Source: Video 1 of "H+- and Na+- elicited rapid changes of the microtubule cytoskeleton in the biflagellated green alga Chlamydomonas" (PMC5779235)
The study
The authors express EB1, a microtubule plus-end-binding protein, fused to the bright fluorescent protein NeonGreen (EB1-NG) at about the endogenous level in Chlamydomonas reinhardtii, and film live cells to ask how the microtubule system behaves in ordinary medium and when ion conditions change.

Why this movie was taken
It is the untreated baseline. Wild-type cells in TAP culture medium are filmed by widefield fluorescence. Three panels, labelled Top, Side and Rear, show cells seen from those directions. Contrast appears inverted, so darker means more EB1-NG, which normally marks growing microtubule plus ends. Chloroplast pigments can add autofluorescence. These cells have two flagella and basal bodies at the apical (top) end, and cortical microtubules in the cell body. Acquisition was 1 frame per second with 1 s exposures; the file has 81 frames, about 41 distinct, and no printed clock. Scale bar probably 5 µm, as in Figure 1.

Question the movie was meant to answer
Where is EB1-NG signal found in an untreated cell, and how, if at all, does it change over time in each view?

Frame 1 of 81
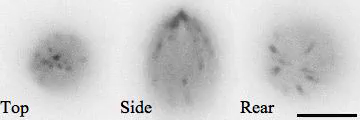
The microtubules of this *Chlamydomonas* cell form a basket: they arise near the basal bodies at the flagellar apex and arch beneath the plasma membrane toward the rear, helping to organise the cell and maintain its polarity. In other systems, EB1 binds the GTP-like tubulin cap of a growing plus end and leaves as the lattice matures behind it, so an EB1-NG comet reports a polymerising microtubule, while stable or shrinking ones go largely unseen. The study asks how this array behaves in ordinary medium and then under altered ions; these untreated cells set the baseline.

Here the array appears polarised and probably actively growing. In the side view, EB1-NG is most concentrated at the apex, where basal bodies and many microtubule origins lie, and smaller spots line both flanks just under the surface. The top view shows a matching central cluster with spots scattered around it. At the rear, about seven separate streaks, each roughly 1 µm long, lie mostly along radial lines, as expected if plus ends travel over the cortex toward the posterior pole. The diffuse cell-body signal is probably unbound EB1-NG plus chloroplast autofluorescence. One frame cannot establish direction or speed, nor whether the apical pool is persistent.

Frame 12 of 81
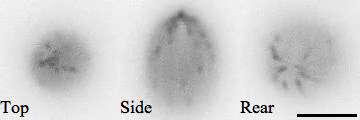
Most plus ends are growing away from the flagellar apex and toward the posterior pole, so the direction left open in the first note now has support. In the rear view, several EB1-NG streaks shift inward by roughly 0.3–0.5 µm, converging on a common region of the posterior surface. The interval lasted about 6 s, giving 0.05–0.1 µm/s, reasonable for microtubule polymerisation.

Individual ends behave independently, and not all head for the pole. On the left, the inner of two comets, its faint tail pointing back toward the pole, moves outward by about 0.6 µm and runs into the one nearer the rim, so the two look like one elongated streak. It is probably an end that has already crossed the posterior surface and is growing up the other side. A new comet enters from the lower edge and strengthens, while the upper-right one fades as it moves inward. Fading could mean that growth paused or switched to shortening, or that the tip left focus.

In the side view, a left-flank comet moves rearward while the apical pool persists, fitting continued growth from near the basal bodies. In the top view, the central cluster rearranges and one peripheral spot shifts outward, as expected for the same array seen end-on.

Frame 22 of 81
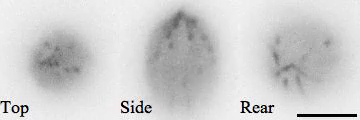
New microtubule ends keep growing out of the apical region while ends that left earlier fade farther back, so the array turns over without losing its polarity. In the side view, the inner EB1-NG comet on each side strengthens and advances about 0.4 µm rearward. At roughly 5 s of real time, that matches the earlier growth estimate. The older left-flank comet also moves rearward but weakens, and the spot on the right, midway down the body, nearly disappears. Loss of the growing cap or drift out of focus could explain either. The apical pool stays strong, probably because new growth replenishes it, although EB1-NG held at the basal bodies would look similar.

At the posterior, a streak from the left lengthens inward until it meets its neighbour in an arch. These are probably separate ends converging or overlapping rather than one microtubule. A fresh spot appears on the opposite side as the radial streak there fades. In the top view, the central cluster persists while the peripheral comet moves another 0.3 µm outward and a second follows it about 0.7 µm behind on nearly the same path, as if two ends were growing along one cortical track.

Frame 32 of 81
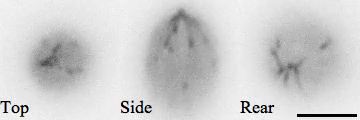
Plus ends approaching from different sides of the cell are meeting at the posterior, supporting the idea that many cortical microtubules grow toward the rear rather than one filament bending. In the rear view, the isolated lower EB1-NG comet advances into the arch, and a faint streak from the opposite side moves inward to join it, leaving a dense meeting point with several arms. The fresh spot on the far side becomes a radial streak and shifts inward by about 0.3 µm. The meeting point lies off the centre of the visible posterior surface; the cell may be tilted.

In the side view, the inner comets advance roughly 0.3–0.7 µm over about 5 s, again near 0.1 µm/s, while flank comets fade. The apical tip stays strong but its shoulders thin, probably as ends leave. A spot strengthens near the posterior, either a plus end arriving or one entering focus. From the top, the central signal reorganises into a wedge with an outward arm, suggesting renewed growth near the basal bodies.

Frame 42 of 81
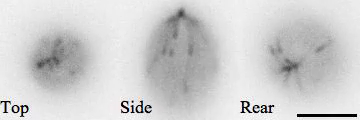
The microtubule ends that met at the posterior are now packing closely together. In the rear view, the EB1-NG arms shorten and the separate spots condense into one dense patch that stays near the same place. The tips probably arrive while EB1-NG leaves the older lattice behind them. Tips stalling there, tips passing through, or new ones replacing those that shrink could all keep the patch bright. A small point now protrudes from the patch toward the left rim, a hint that an end is leaving. The long streak on that flank fades along its inner part, leaving its outer end beside a separate comet that has been growing in from the rim. On the opposite side, the radial comet advances about 0.3 µm inward with a faint tail trailing toward the rim.

In the side view, the right inner comet and a newer one nearer the apex move about 0.5 and 0.4 µm rearward, roughly 0.1 µm/s. The posterior spot shifts slightly rearward and fades into a thin streak, favouring a growing end over mere focus drift. The apical pool narrows to a sharp tip, so a persistent basal-body-associated fraction is possible. In the top view, the central wedge resolves into discrete spots.

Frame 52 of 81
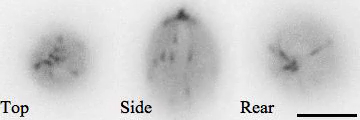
The plus ends keep growing rearward while the apical region loads more EB1-NG, so departing ends are probably being replaced by new ones. In the side view, the left pair and the right inner comet each advance about 0.4–0.6 µm, close to 0.1 µm/s. They move side by side at similar rates, as expected for separate microtubules growing under similar conditions. The comet nearest the apex also advances but weakens, and a gap opens behind it, consistent with EB1-NG leaving the older lattice. The apical pool then broadens from a narrow tip into a cap, more consistent with ends starting to grow than with a fixed basal-body fraction alone, though both may contribute.

At the posterior, traffic runs both ways. The point protruding from the meeting patch moves outward as a distinct spot, meets the comet coming in from the left rim about halfway, and the two signals join into a bridge to the patch. Some ends therefore probably grow across the pole and up the opposite side, instead of stopping there. The patch loses its side arms but persists, and the outer of the two rim signals fades. The opposite comet advances about 0.5 µm inward and thins. From the top, an outer spot of the central cluster shifts slightly outward.

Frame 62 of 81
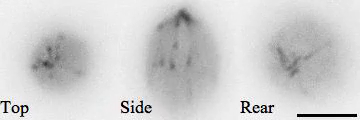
A new set of microtubule ends is probably starting rearward from the flagellar apex, supporting the earlier idea that the broadened cap reflected growth starting there. In the side view, the apical EB1-NG cap opens into two prongs pointing into the cell body, while a shoulder spot moves about 0.6 µm down the flank. The tip stays strongly labelled, so a basal-body-associated pool may coexist.

Farther back, the comets advance about 0.3–0.7 µm (roughly 0.1 µm/s). The inner left comet pulls ahead of the right one it had been level with, indicating that each plus end sets its own rate. The posterior streak nearly fades out.

At the rear, the lone radial comet extends inward and reaches the meeting patch from the opposite side, while the patch loosens into thinner arms. Part of that loosening is ends leaving. A spot at the lower edge of the patch moves about 0.4 µm outward, and the darkest part of the left arm shifts toward the rim. The patch thus looks like a place where tips arrive, cross and depart, with EB1-NG probably also being lost from lattice behind them, rather than a fixed structure. From the top, the central spots rearrange and a peripheral one moves outward as it fades.

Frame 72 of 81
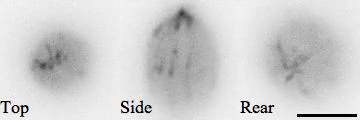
The microtubule ends keep growing rearward, but not in step. In the side view, the two left-flank comets and the one nearer the apex advance about 0.5–0.6 µm, again near 0.1 µm/s if 5 s passed, while the right comet moves less and thins, perhaps slowing or leaving focus. The comet nearest the apex dims partway, then reappears farther back, so brief fading need not mean that an end stopped growing. The apical prongs lengthen slightly while the tip stays strong, and the shoulder comet stretches along the flank, fitting growth along the cortex.

At the posterior, the lowest EB1-NG spot moves about 0.5 µm outward beyond the junction of the arms, so some ends probably grow past the meeting point rather than stall there. The incoming radial streak loses its outer tail, as expected if EB1-NG leaves ageing lattice behind an advancing tip. From the top, central spots redistribute and a peripheral one disappears.

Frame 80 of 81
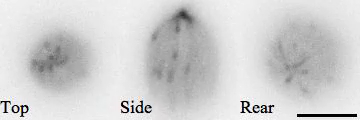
Growth from the apex continues to the end of the record, and a microtubule end is separating from the apical pool. In the side view, the left EB1-NG prong becomes a distinct spot joined to the tip by a thin neck and moves about 0.3 µm rearward. The other prong draws back into the cap, probably through lost EB1-NG or a focus change. The shoulder and mid-body comets advance about 0.3–0.5 µm in roughly 4 s, near 0.1 µm/s. The thinned right comet also advances and becomes clearer, so it had not stopped growing.

At the posterior, the meeting patch thins into crossing arms, fitting EB1-NG loss from older lattice. Ends keep leaving the junction. The lowest spot moves another 0.2 µm outward, more slowly than before, and a fainter spot beside it separates from the junction and moves about 0.4 µm outward, near 0.1 µm/s. A third faint spot creeps outward on the upper side. Departure in several directions supports the suggestion that ends grow past the pole and up the opposite side. From the top, the central cluster spreads into smaller spots.

The untreated baseline is thus persistent apical signal with continual, unsynchronised growth toward the rear, where some ends probably cross the pole.

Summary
*Chlamydomonas* microtubules form a polarised cortical basket, with plus ends growing from the basal-body region toward the posterior. EB1-NG marks those growing ends; stable or shrinking microtubules are largely unseen. Each distinct frame lasts 1 s, about 40 s in total.

At the start, EB1-NG is concentrated at the apex, with comets along the flanks and radial streaks at the rear. By about 11 s (frame 22), inner comets have left the apex in side view, and rear streaks are converging. From about 20 to 40 s (frames 42–80), flank comets advance 1.5–2 µm at roughly 0.1 µm/s, while one on the right slows late. The apical pool never disappears: it is a narrow tip at frame 42, a two-pronged cap at frame 62, and sheds a rearward spot by frame 80. Posterior ends gather into a dense patch, strongest at about 22 s, which then loosens into thin crossing arms as several spots move outward from it. Apical replenishment probably balances the loss of EB1-NG from older lattice, so the array renews itself while keeping its polarity.

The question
The movie answers this clearly for the cell body. In side view, EB1-NG is persistently concentrated at the apex and forms comets that travel rearward along the cortex (frames 22, 42, 62 and 80). In top view, a central cluster persists while its spots rearrange, and peripheral comets travel outward, two of them in succession along nearly the same path (frames 1–62). In rear view, most streaks move inward and meet off-centre (frames 1–42); others move outward, one early (frames 1–10) and several from the patch later (frames 42–80). The pattern is therefore stable overall but continually changing in detail.

The answer is partial elsewhere: flagellar signal cannot be judged, nucleation and shrinkage are not directly seen, speeds depend on the stated frame rate and probable scale, and each view shows one cell.

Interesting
Posterior ends converge off-centre and hold a patch there for about 15 s, yet spots then leave it in several directions at 0.05–0.1 µm/s. The simplest reading is that ends meet, cross the pole and grow up the opposite side, with no permanent capture. I am fairly sure of the outward movement, but not that each outgoing spot is the same end that came in. Three-dimensional imaging with labelled tubulin, in many cells, would show this.

Neighbouring flank comets run almost parallel for about 20 s, covering up to 2 µm without an obvious stop (frames 42–80), and two top-view comets follow one another. They may follow rootlets, which are stable bundles running rearward under the membrane (PMC6070942), or existing microtubules. I am fairly sure of the runs, but not of guidance. Two-colour EB1 and tubulin imaging, with kymographs, would test it.

The apical pool alternates between a compact tip and a spreading cap: its signal falls by about a fifth from 10 to 24 s and recovers by 32–36 s, as if ends start in bursts over a retained fraction. My confidence is low, because focus changes could contribute and few cycles are seen. Longer recordings with a basal-body marker would test for bursts, and photobleaching the apex would show how much EB1-NG exchanges.

